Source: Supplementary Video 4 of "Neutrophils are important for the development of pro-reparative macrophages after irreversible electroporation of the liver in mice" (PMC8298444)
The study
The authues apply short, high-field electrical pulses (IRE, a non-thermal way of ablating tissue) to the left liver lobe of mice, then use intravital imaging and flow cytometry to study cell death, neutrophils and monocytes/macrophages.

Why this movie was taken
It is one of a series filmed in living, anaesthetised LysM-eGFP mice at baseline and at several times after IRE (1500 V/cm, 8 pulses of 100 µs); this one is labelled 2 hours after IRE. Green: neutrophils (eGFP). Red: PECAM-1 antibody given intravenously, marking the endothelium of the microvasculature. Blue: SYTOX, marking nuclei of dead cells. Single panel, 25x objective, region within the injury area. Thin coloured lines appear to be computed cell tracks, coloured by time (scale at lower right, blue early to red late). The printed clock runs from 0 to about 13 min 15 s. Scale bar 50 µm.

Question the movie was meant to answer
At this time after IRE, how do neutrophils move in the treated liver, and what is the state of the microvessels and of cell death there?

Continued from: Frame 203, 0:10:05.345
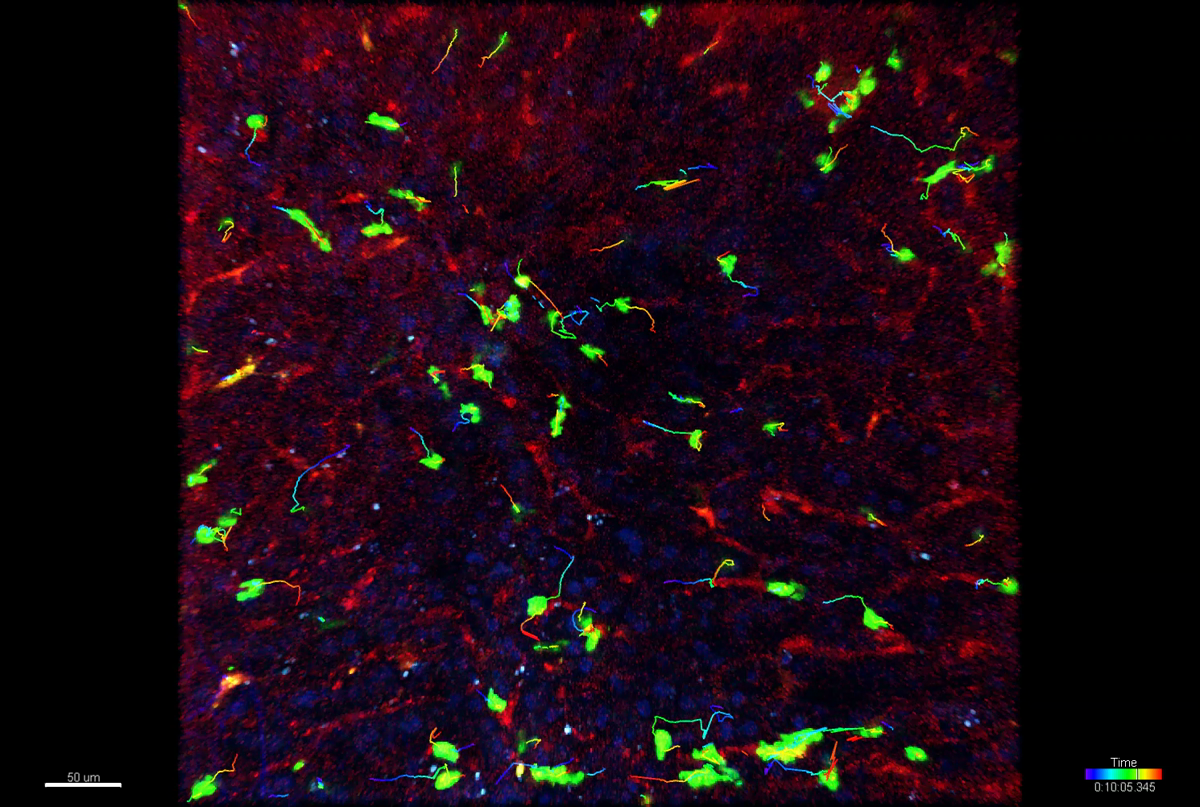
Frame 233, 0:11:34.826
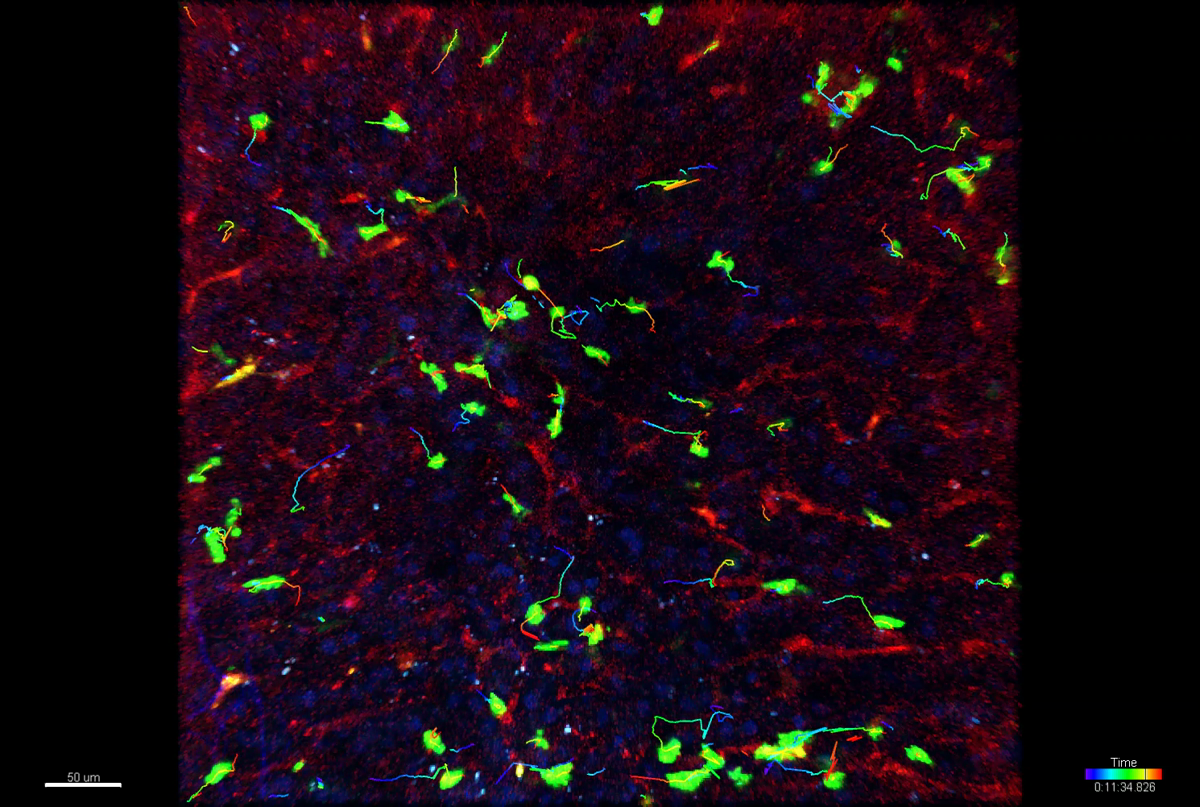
Single neutrophils continue to crawl and reshape, with no shared focus. In the upper left, one moves about 16 µm down its path, then dims and stretches thinly sideways toward a neighbour, as though turning or squeezing into a narrow space while leaving the imaged depth. Just right of centre, another advances about 9 µm, while the long cell in the upper left barely shifts. The long body in the upper right shortens into a compact one, probably by drawing in its rear.

Near the lower edge, the row of neutrophils remains largely in place, so these cells are either slow in that passage or held there by adhesion.

One straight PECAM-1 segment in the lower right now runs clearly for roughly 75 µm, showing endothelium preserved along a vessel, though not that blood flows through it. Early in the interval neutrophils, PECAM-1 and SYTOX-marked nuclei all brighten together, and branching fibres in the SYTOX channel at the lower left peak and then fade. The fibres are too long and thin for nuclei and are probably matrix collagen, perhaps of the liver capsule; their coming and going points to another change in depth rather than to a wave of death.

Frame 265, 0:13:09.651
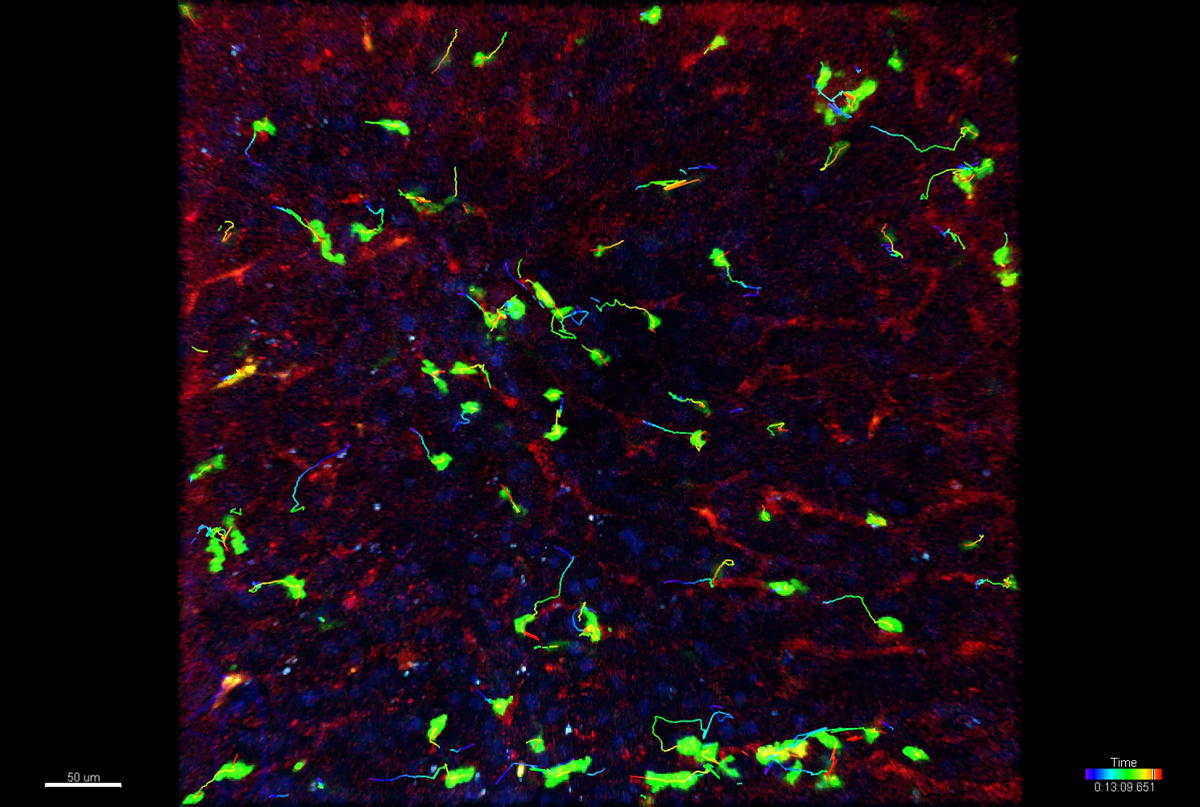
The neutrophils are still migrating individually as the recording nears its end, each cycling between rounded and stretched forms. Near the centre, a rounded neutrophil elongates and pushes about 15 µm along its path until it touches a neighbour. At the lower left, a rod-like one moves its bulk forward by a similar distance: its front broadens, a tapering rear trails behind, and by the end that rear has been drawn in to leave a compact, lobed body. This is a full cycle of protrusion and retraction. Below the centre, a long body thins in the middle into two separate bodies, most likely two touching cells parting.

Near the lower edge, one neutrophil crawls about 15 µm toward the crowded row, while much of the row stays put. Retention there, by adhesion or confinement, remains plausible, but no wider swarm forms.

The branched PECAM-1 segment sharpens again as the straight one becomes patchier, which favours small depth shifts over vessel repair or loss. The number of SYTOX-marked nuclei stays level, so this interval gives no sign of new death.

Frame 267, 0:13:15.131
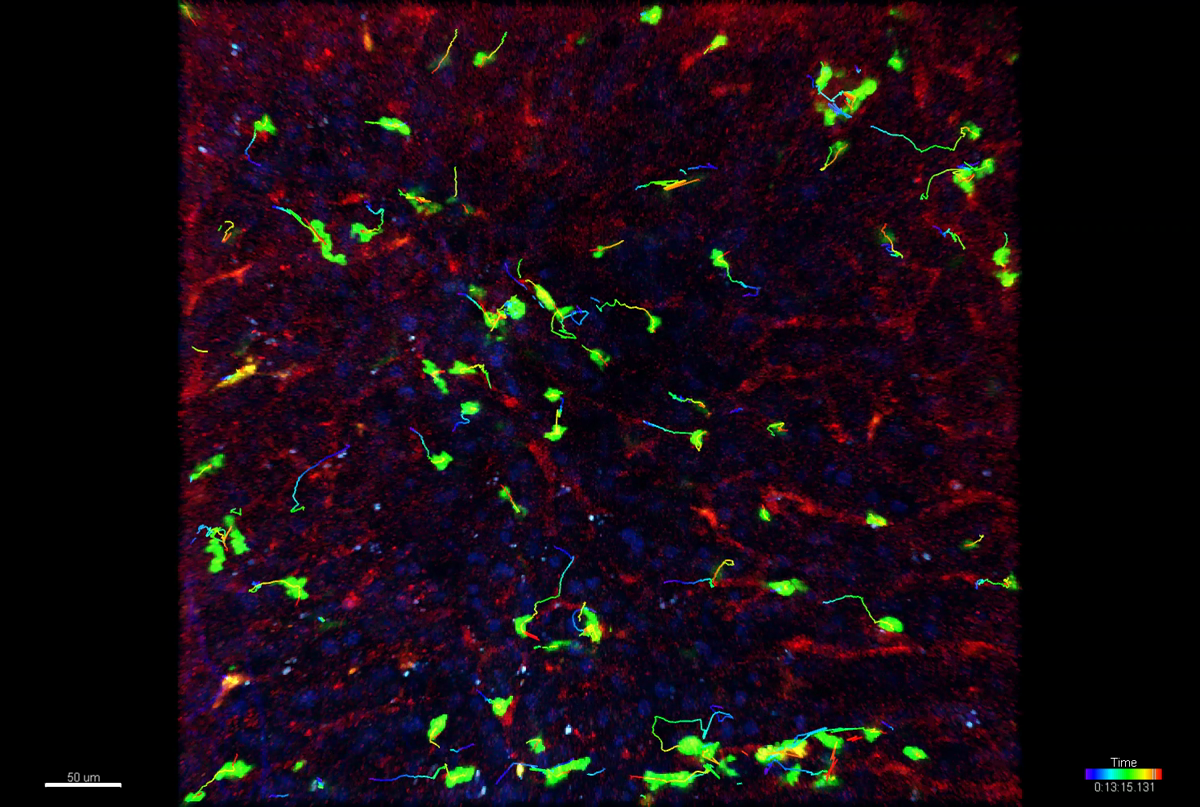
The neutrophils show no resolvable migration in these last 5.5 seconds, which is expected: at the roughly 10 µm/min seen earlier, even a fast crawler would cover only about 1 µm. The cells near the centre, the upper-right cluster and the lower-edge row all keep their positions and outlines.

The straight PECAM-1 segment in the lower right, patchy a moment ago, is clearer again. Endothelium could not rebuild a vessel wall in seconds, so this strengthens the view that these fluctuations come from small depth shifts or image noise. SYTOX marks many rounded nuclei, about 7 µm across and of hepatocyte-nucleus size, among smaller bright specks, with no sudden additions.

Taken together, the recording shows motile neutrophils taking individual, often bending paths, with some held locally, among widespread dead nuclei and preserved vessel segments. Marked nuclei and visible neutrophils became more numerous as vessel segments sharpened, yet most nuclei seen at the outset faded, so the imaged layer changed and the rise is not a clean measure of death or arrival. Whether these cells crawl inside sinusoids or through dead parenchyma, and whether those vessels carry blood, remains unresolved.

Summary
IRE opens cell membranes throughout the pulsed tissue. Two hours later, this liver holds motile neutrophils among preserved but discontinuous PECAM-1-labelled vessel segments and many SYTOX-marked dead nuclei. Neutrophils crawled individually: most moved about 2-4 µm/min, the fastest about 10-12 µm/min over a minute or more, and others barely moved. They cycled between rounded, elongated and lobed forms, consistent with amoeboid crawling. One turned through a T shape near 8:08. Contacts were often temporary: by 5:09 a cell had left the upper-right cluster, and between 5:09 and 8:08 a large cell travelled about 35 µm from the lower-edge group. Other cells gathered near that edge and around an upper-right PECAM-1-rich patch, and many stayed there. No wider swarm formed.

Detected neutrophils rose from about 16 to 60 and SYTOX-marked nuclei about 1.7-fold, while PECAM-1 segments sharpened. Only about a quarter of the initial nuclei remained detectable, however, and all three signals jumped together near 10:05. The imaged layer clearly changed, so recruitment, new death and vessel recovery cannot be separated from depth.

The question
The movie answers partly. Neutrophil migration is active, heterogeneous and mostly uncoordinated, with local retention (0:00, 5:09, 8:08, 13:15). Endothelium survives in places, including a segment of about 75 µm at 11:34. Patchy PECAM-1 is not proof of damage: the study's untreated baseline movie (Supplementary Movie 1) is patchy too, and sinusoidal endothelium is reported to carry less PECAM-1 than other endothelium [PMC8564042]. This movie does not measure flow; the study describes treated vessels as perfused at 30 minutes (Supplementary Movie 6). Dead nuclei of hepatocyte size are widespread, densest in the lower tissue from the start; their cell type, fraction and time of death remain unknown. Counted alike, the study's single recordings hold about 2-5 neutrophils per 0.1 mm² at baseline, 2-6 at 30 minutes, 4-10 at 1 hour, 6-23 here and 16-29 at 4 hours. This fits accumulation after IRE, but differs by field and depth, and the baseline count also rises while filmed.

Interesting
First, neutrophils line up along the lower edge (8:08-13:15) where PECAM-1 signal runs beneath part of the row. A sinusoid or adhesive surface may guide them; moderately sure of the alignment, unsure of its cause. Three-dimensional imaging with a basement-membrane label and plasma tracer, plus integrin blockade, would test this.

Second, an elongated body at the left margin, and another farther down, carry both eGFP- and PECAM-1-channel signal and stay nearly fixed while neighbours crawl. Similar double-signal bodies appear in the 30-minute and 1-hour movies, so they are not peculiar to this time. They could be LysM-expressing macrophages that captured antibody, autofluorescent cells or adherent neutrophils; Ly6G and F4/80 labels with unstained and isotype controls would separate these.

Third, dead nuclei surround neutrophils that crawl even where PECAM-1 is weakest. They may have entered parenchyma or be using unlabelled sinusoids; low confidence in either. Endothelial-reporter mice with a plasma tracer, depth-resolved tracking and a fixed tissue landmark would show whether cells are inside vessels and whether death and arrival really increase.

